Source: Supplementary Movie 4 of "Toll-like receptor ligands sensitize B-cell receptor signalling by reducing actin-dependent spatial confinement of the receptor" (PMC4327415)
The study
The authors track single B-cell receptors (BCRs) in the plasma membrane of primary mouse splenic B cells, to ask how Toll-like receptor ligands and the actin cytoskeleton affect receptor movement and signalling.

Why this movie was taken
It is the actin-disruption test in resting B cells (no Toll-like receptor ligand; freshly isolated or cultured overnight with the survival cytokine BAFF, which of the two is not stated). Cells were treated with 1 µM latrunculin B, which partially disrupts actin filaments, for 3 min before imaging. Surface IgM was sparsely labelled with biotinylated anti-IgM Fab and streptavidin-655 nm quantum dots, which can blink. Cells sat on coverslips coated with a non-stimulatory anti-MHCII antibody. Left: fluorescence alone. Right: apparently the same recording with computed tracks overlaid in cyan and dark blue. The paper's figures use cyan for tracks classified as free and red for confined; dark blue here is presumably confined, but this is not stated. Epifluorescence, about 33 frames per second, about 10 s. No clock or scale bar is visible.

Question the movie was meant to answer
How do individual BCRs move in the membrane of a resting B cell when its actin cytoskeleton has been disrupted?

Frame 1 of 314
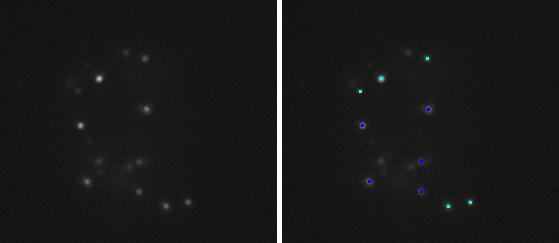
The resting B cell carries many thousands of IgM receptors in its plasma membrane, each a membrane immunoglobulin paired with the signalling subunits Igα and Igβ. From other work, cortical actin just beneath the membrane, linked by ERM proteins, acts as a set of fences that corral receptors and limit their encounters with one another and with co-receptors such as CD19. Latrunculin B binds actin monomers, so filaments that turn over are not replaced. After 3 min at 1 µM the cortex should be thinned rather than gone, and the experiment asks whether receptors then roam farther. In other studies, loosening actin raises BCR mobility and can trigger signalling without antigen.

Here about a dozen or more well-separated IgM receptors are visible through their quantum dots, only a small sample of the total; the cell outline and actin are unlabelled. The monovalent Fab should avoid deliberate crosslinking, and the MHCII tether holds the cell without engaging the BCR. Bright, sharp dots probably lie near the focal plane at the coverslip-facing membrane, whereas faint ones may be out of focus or partly blinked off. The ten tracked receptors split evenly between the free class and the presumably confined class, but with no displacement yet, this frame cannot show mobility.

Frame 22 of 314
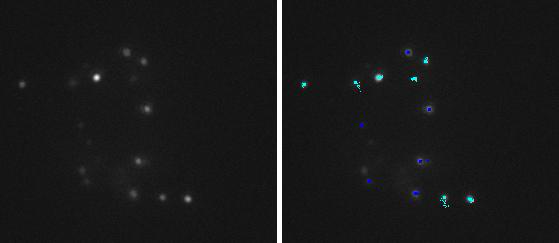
Individual IgM receptors have begun to separate by behaviour within about 0.6 s. Receptors classed as free take short, irregular steps, and one near the lower edge of the group has wandered about two spot widths from its start, as expected for Brownian diffusion in the membrane rather than directed transport. Others, such as the one midway along the right side, barely leave their starting point, so receptors of very different mobility coexist after latrunculin. Residual actin could be holding the slow ones, but so could receptor clusters or other membrane partners; this movie alone cannot separate these.

The presumed confined class is not wholly still: one receptor low in the group shifts early, then stays near its new site. On the lower right, one receptor appears to hop between two neighbouring spots and back, but in a few frames a dim dot at the inner spot is lit beside it. Two receptors, one bright and one dim, blinking in turn are therefore the likelier cause. Three newly tracked dots and the dimming of a stationary one probably reflect blinking or focus, not receptor arrival or loss.

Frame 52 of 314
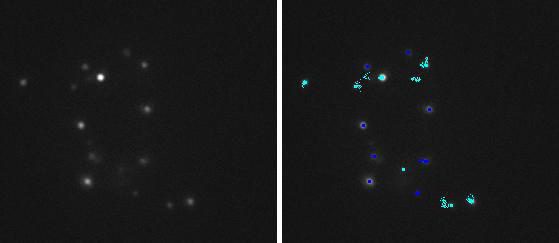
Over roughly the next 0.9 s the mobility difference widens: free-class IgM receptors explore more membrane, while several presumed confined receptors stay put. The receptors midway along either side hardly move even as their dots brighten or dim, which is blinking. Partial actin loss has therefore not made every receptor mobile; remaining filaments or other membrane partners could be holding them.

Among free receptors, the one left of the brightest dot steps out toward it. A dot then lights up near its start while the first is still visible closer in, so two receptors share this stretch of membrane rather than one diffusing out and back. The brightest receptor shifts slightly, then slows, and the two lowest free receptors widen their irregular trails, still consistent with random diffusion.

A faint, untracked receptor low on the left travels farther than many tracked ones, and a nearby dot is then tracked as presumed confined. The class probably describes a whole track segment, so it can miss earlier movement. The bright receptor of the lower-right pair now takes up positions between the two spots, which fits either short steps of its own or overlap with its dim neighbour.

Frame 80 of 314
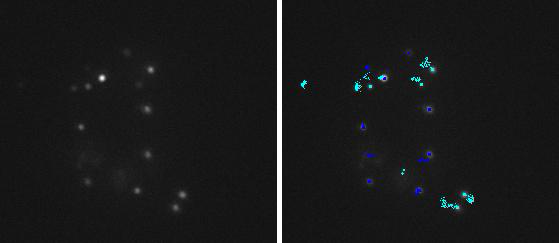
Free-class IgM receptors keep spreading over new membrane, some of them in a late burst. The upper-right receptor leaves its earlier patch in about the last 0.2 s. Of the two lowest, the inner one works its way toward its neighbour through the interval, and the outer one steps toward it in about the last 0.1 s. Because these steps differ in direction, they fit independent diffusion better than cell drift or actin-driven flow; nothing here shows the pair meeting or binding.

The nearer of the two receptors left of the brightest one drifts up to it early on, overlaps its image for about 0.3 s, then comes away again. That is a close pass, not evidence of binding. The brightest receptor's free-class trail is followed by a presumed confined marker at about this time, so the overlap may have broken its track; the receptor itself moves little.

The bright receptor on the lower right leaves its line of positions for a new site, which shows that it moves and is not one of two fixed dots. The receptor midway along the right side still barely moves, so strong restraint persists after latrunculin. The lower-left dot nearly vanishes, then returns in place, which is blinking.

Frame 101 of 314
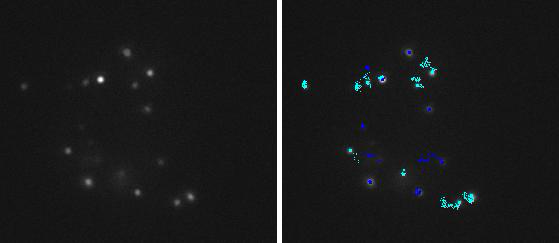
IgM receptors now show that mobility under thinned actin is graded rather than a clean split between free and confined. The bright receptor on the lower right, still in the presumed confined class, steps outward over this 0.6 s by roughly three spot widths, as far as some free-class receptors go. It could be leaving a loose corral or simply diffusing, and its class does not match its range. Its dim neighbour is lit at the inner spot in the later part of the interval and has not moved, so a mobile and a held receptor sit side by side. The far-left receptor, classed as free, lights up again and stays in a small patch, so class and visible range again do not match one to one.

On the lower left, a receptor comes into view, is tracked as free and heads outward over about 0.3 s. A run that short can arise by chance in random diffusion. The two lowest receptors draw closer, then one steps away, so they show no lasting association.

The receptor midway along the right side still barely moves, and its left counterpart fades in place, probably by blinking. Some restraint therefore survives latrunculin, whether from residual actin or other partners.

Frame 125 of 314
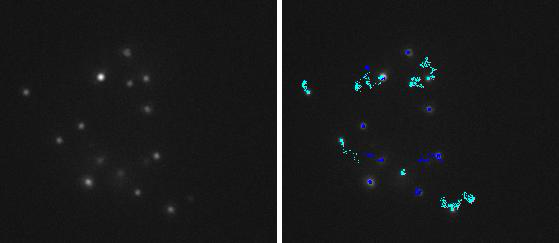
Free-class IgM receptors keep finding new membrane over this 0.7 s. The far-left one now leaves its small patch, so its earlier restriction was temporary or chance. The lower-left receptor continues outward, then slows and jitters, which supports random diffusion over directed transport.

The receptor left of the brightest one lights up beside it, touches its blurred image, then is no longer distinguishable. It may lie within that glare or have blinked off; binding cannot be inferred. The two lowest receptors come close again before one moves away and the other dims, again showing only a passing approach.

The receptor midway along the right side goes dark and returns to the same place, and its left counterpart also relights in place, so strong restraint survives latrunculin.

The lower-right receptor turns back from its outermost point and wanders in a small area, so its outward run was not steady escape. The dim dot at the inner spot flickers on in the same place while it does so: a roaming receptor and a held one share this trail, only a couple of spot widths apart.

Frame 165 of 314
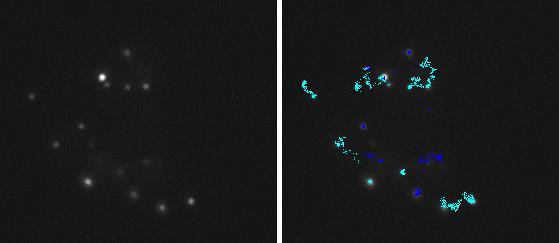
Free-class IgM receptors keep diffusing over this 1.2 s, and one close encounter comes apart. A receptor reappears left of the brightest one, merges with its image, then emerges on the far side. If this is one receptor, it passed by without lasting association, so the earlier merging did not mean binding, though blinking allows two separate dots.

The far-left receptor advances into new membrane and then hovers. The lower-left receptor ends its outward run and jitters locally, as random diffusion predicts. The lowest pair approaches and parts again.

The bright lower-left receptor changes from presumed confined to free class without visibly moving, so class follows track segments and does not always match visible roaming. The mid-right and mid-left receptors still hold position through blinking, so restraint persists after latrunculin. On the lower-right trail, the roaming receptor keeps jittering near the outer end and then fades, while the dim one relights at the inner spot it has kept all along, so the two have differed in mobility for several seconds.

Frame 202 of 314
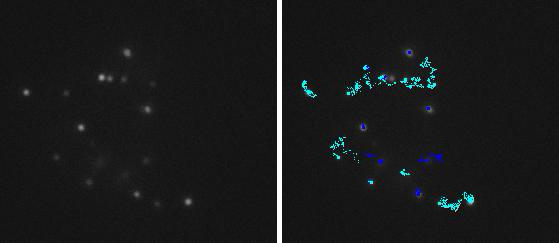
Free-class IgM receptors keep changing direction over this 1.1 s, as random diffusion predicts. The far-left receptor backtracks along its earlier trail, and the lower-left one leaves its local patch for new membrane on a different heading.

A receptor beside the brightest one steps away, returns until their images overlap, then separates again. Nearby diffusing molecules often re-encounter each other, so repeated contact need not mean binding, although a weak or brief interaction cannot be excluded. Meanwhile, a free receptor lights up again farther left, where a separate receptor was already seen beside this companion several seconds ago. It does not decide whether the companion passed the brightest receptor, which stays the simplest reading but is unproven across the overlap. The inner receptor of the upper-right pair also approaches this area, making identities harder to follow.

The mid-right receptor relights where it vanished and stays there, and its left counterpart holds position. Their restraint has thus outlasted several seconds of imaging under latrunculin, though its molecular cause remains unseen.

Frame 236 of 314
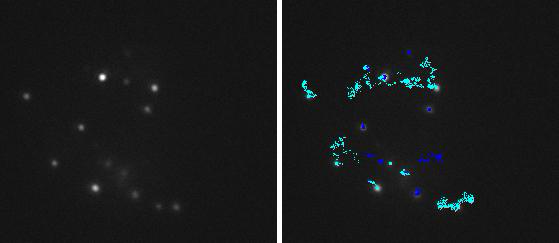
A receptor that had been held locally now shifts ground. The bright lower-left IgM receptor, which switched from presumed confined to free class while hardly moving, keeps its place for the first 0.4 s of this 1.0 s interval, creeps back and forth over a slightly wider patch, then steps about one spot width away in roughly the last 0.1 s. It may have slipped past a gap in the thinned actin or let go of a partner, but one short step could also be chance diffusion within a loose corral.

Other free receptors keep wandering: the upper-right one edges just past its earlier trail, and the outer member of the lowest pair moves back inward toward its partner. The companion of the brightest receptor overlaps its image, then separates and fades, again giving no evidence of stable binding.

The mid-right and mid-left receptors go dark briefly and relight in place, so strong restraint still persists beside this shift. The topmost receptor dims where it sat, most likely by blinking.

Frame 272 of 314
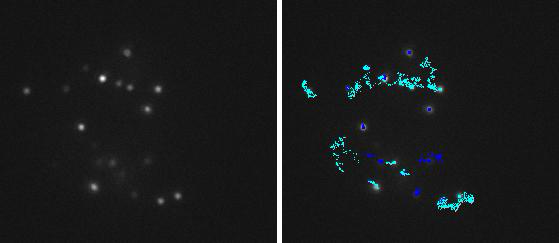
The bright lower-left IgM receptor has not gone on to roam: it partly retraces its step, then jitters in its short trail over this 1.1 s. It may be diffusing slowly in a loose corral, or have been caught again after a short hop.

Other free receptors keep wandering. The far-left one gradually backtracks along its earlier path, the upper-right one steps slightly outward, and the outer member of the lowest pair enters new membrane while its partner stays nearby. Right of the brightest receptor, two dots are repeatedly lit together: its recent companion, which has moved away from it, and the inner receptor of the upper-right pair, which has wandered in. They come within one or two spot widths of each other, then move apart somewhat, another close approach without lasting association.

The topmost receptor relights where it dimmed, confirming blinking, and the mid-right and mid-left receptors still hold position. Residual actin or other partners could be restraining these receptors; the movie cannot tell which.

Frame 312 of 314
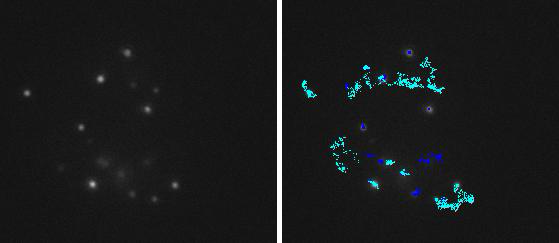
IgM receptors end the movie as they have behaved throughout, with roaming and restraint side by side in a latrunculin-treated membrane. Over this 1.2 s the lowest pair separates: the outer receptor drifts inward over the cell and the inner one heads the other way late on, both into unvisited membrane, so their long proximity was not stable binding. The upper-right receptor edges outward, returns and dims.

The bright lower-left receptor slides back along its short trail and then partly returns. This favours slow diffusion or a loose corral over release, without excluding brief recapture. The faint lower-left free receptor relights now and then near the newest part of its trail.

The mid-right receptor goes dark for much of the interval and the mid-left one briefly, yet both relight in place, and the topmost receptor has also kept its position, so restraint lasts nearly the whole 10 s in all three. Thinned actin thus permits wide roaming without freeing every receptor. Whether latrunculin increased mobility requires untreated cells, which this movie does not show.

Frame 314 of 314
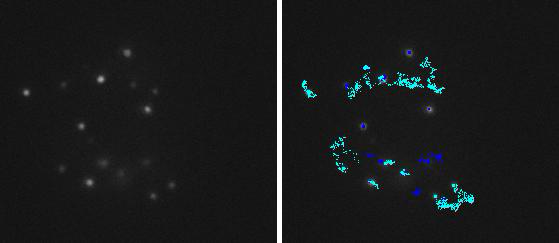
The membrane changes little over the last 0.06 s, but the step lengths still separate mobile from held IgM receptors. The bright lower-left receptor and both members of the lowest pair each take a short step, while the mid-right and mid-left receptors barely shift. The three steps point roughly the same way, yet the receptors higher up do not follow, so the whole cell is not drifting. Chance diffusion is enough to explain them, although a small local movement of the membrane cannot be excluded. The lowest pair ends slightly closer together, so its recent separation was not a steady course.

Blinking accounts for most of the rest: a presumed confined receptor near the pair fades out, while one far to the left of the brightest relights beside its short track, and the faint one near the newest part of the lower-left trail brightens in place. The movie ends with restraint and roaming still coexisting under thinned actin.

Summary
A resting B cell's IgM receptors diffuse in a membrane backed by cortical actin; in other work, blocking actin polymerization in unstimulated B cells raised BCR diffusion and triggered signalling [PMC6978525]. Here latrunculin B has probably thinned that actin, and quantum dots mark a sparse sample of receptors. At the start, tracked receptors have no displacement to compare. By about 2.4 s, free-class receptors have made irregular trails, whereas those midway along either side stay put. By about 5 s, roaming receptors have entered new membrane, reversed direction and passed close to others without clear lasting association. The bright lower-left receptor stays nearly still until about 6.5 s, creeps, steps away at about 7 s, then partly retraces its path, which suggests slow diffusion or a loose corral rather than lasting release. By about 9.5 s, the lowest pair has moved into unvisited membrane, while the mid-right, mid-left and topmost receptors remain in place after blinking. Mobility is therefore graded, with roaming and restraint coexisting throughout.

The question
Individual BCRs move heterogeneously: many wander along irregular, reversing paths that fit random diffusion, some explore small patches, and at least three hardly move for nearly 10 s. Over the whole movie the widest-ranging receptors cover about five to eight spot widths, the held ones less than one. Frames 80, 165 and 314 show free-class trails growing at the top, lower left and bottom; frames 1, 236 and 314 show the mid-right and mid-left receptors holding position. The class is an imperfect guide, since one lower-right receptor of the presumed confined class ranges as far as many free ones. The movie answers the question partly. It shows the range of movement in what appears to be one cell, but blinking breaks tracks and receptor identities can be confused. It cannot by itself show that latrunculin increased mobility, and it has no actin or signalling readout. The study's companion movie of a BAFF-cultured cell helps: there most receptors hold still, and the median mean-square displacement over 0.9 s is about eight times smaller than here. That is one cell each and assumes equal magnification, supported only by equal spot size, so it agrees with an actin effect without proving it.

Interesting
First, three receptors stay held while others roam, and on the lower right a dim held receptor sits within a couple of spot widths of a roaming one. Restraint is therefore local to a receptor or a very small area. Residual actin, receptor clusters or another membrane partner could anchor them; the cause is unknown. Two-colour tracking with an actin reporter, across latrunculin doses, would test whether held receptors sit on surviving filaments.

Second, tracked receptors surround a central area that no trail enters. The tight MHCII-tethered contact might exclude quantum dots, or membrane there might lie out of focus. The BAFF-cultured cell does show receptors near its middle, so exclusion is not general, and chance is possible with so few receptors. Confidence is low. Interference reflection imaging, a membrane dye and a smaller Fab dye would separate these explanations.

Third, the lowest two receptors approach and part repeatedly, and both end displaced inward over the cell. They are never resolved closer than about two spot widths, so chance re-encounter is sufficient, though local membrane movement could shift both. Confidence in any coupling is low. Two-colour Fab tracking beside an unrelated membrane protein, compared with simulated independent diffusion, would test for correlated steps and prolonged contacts.

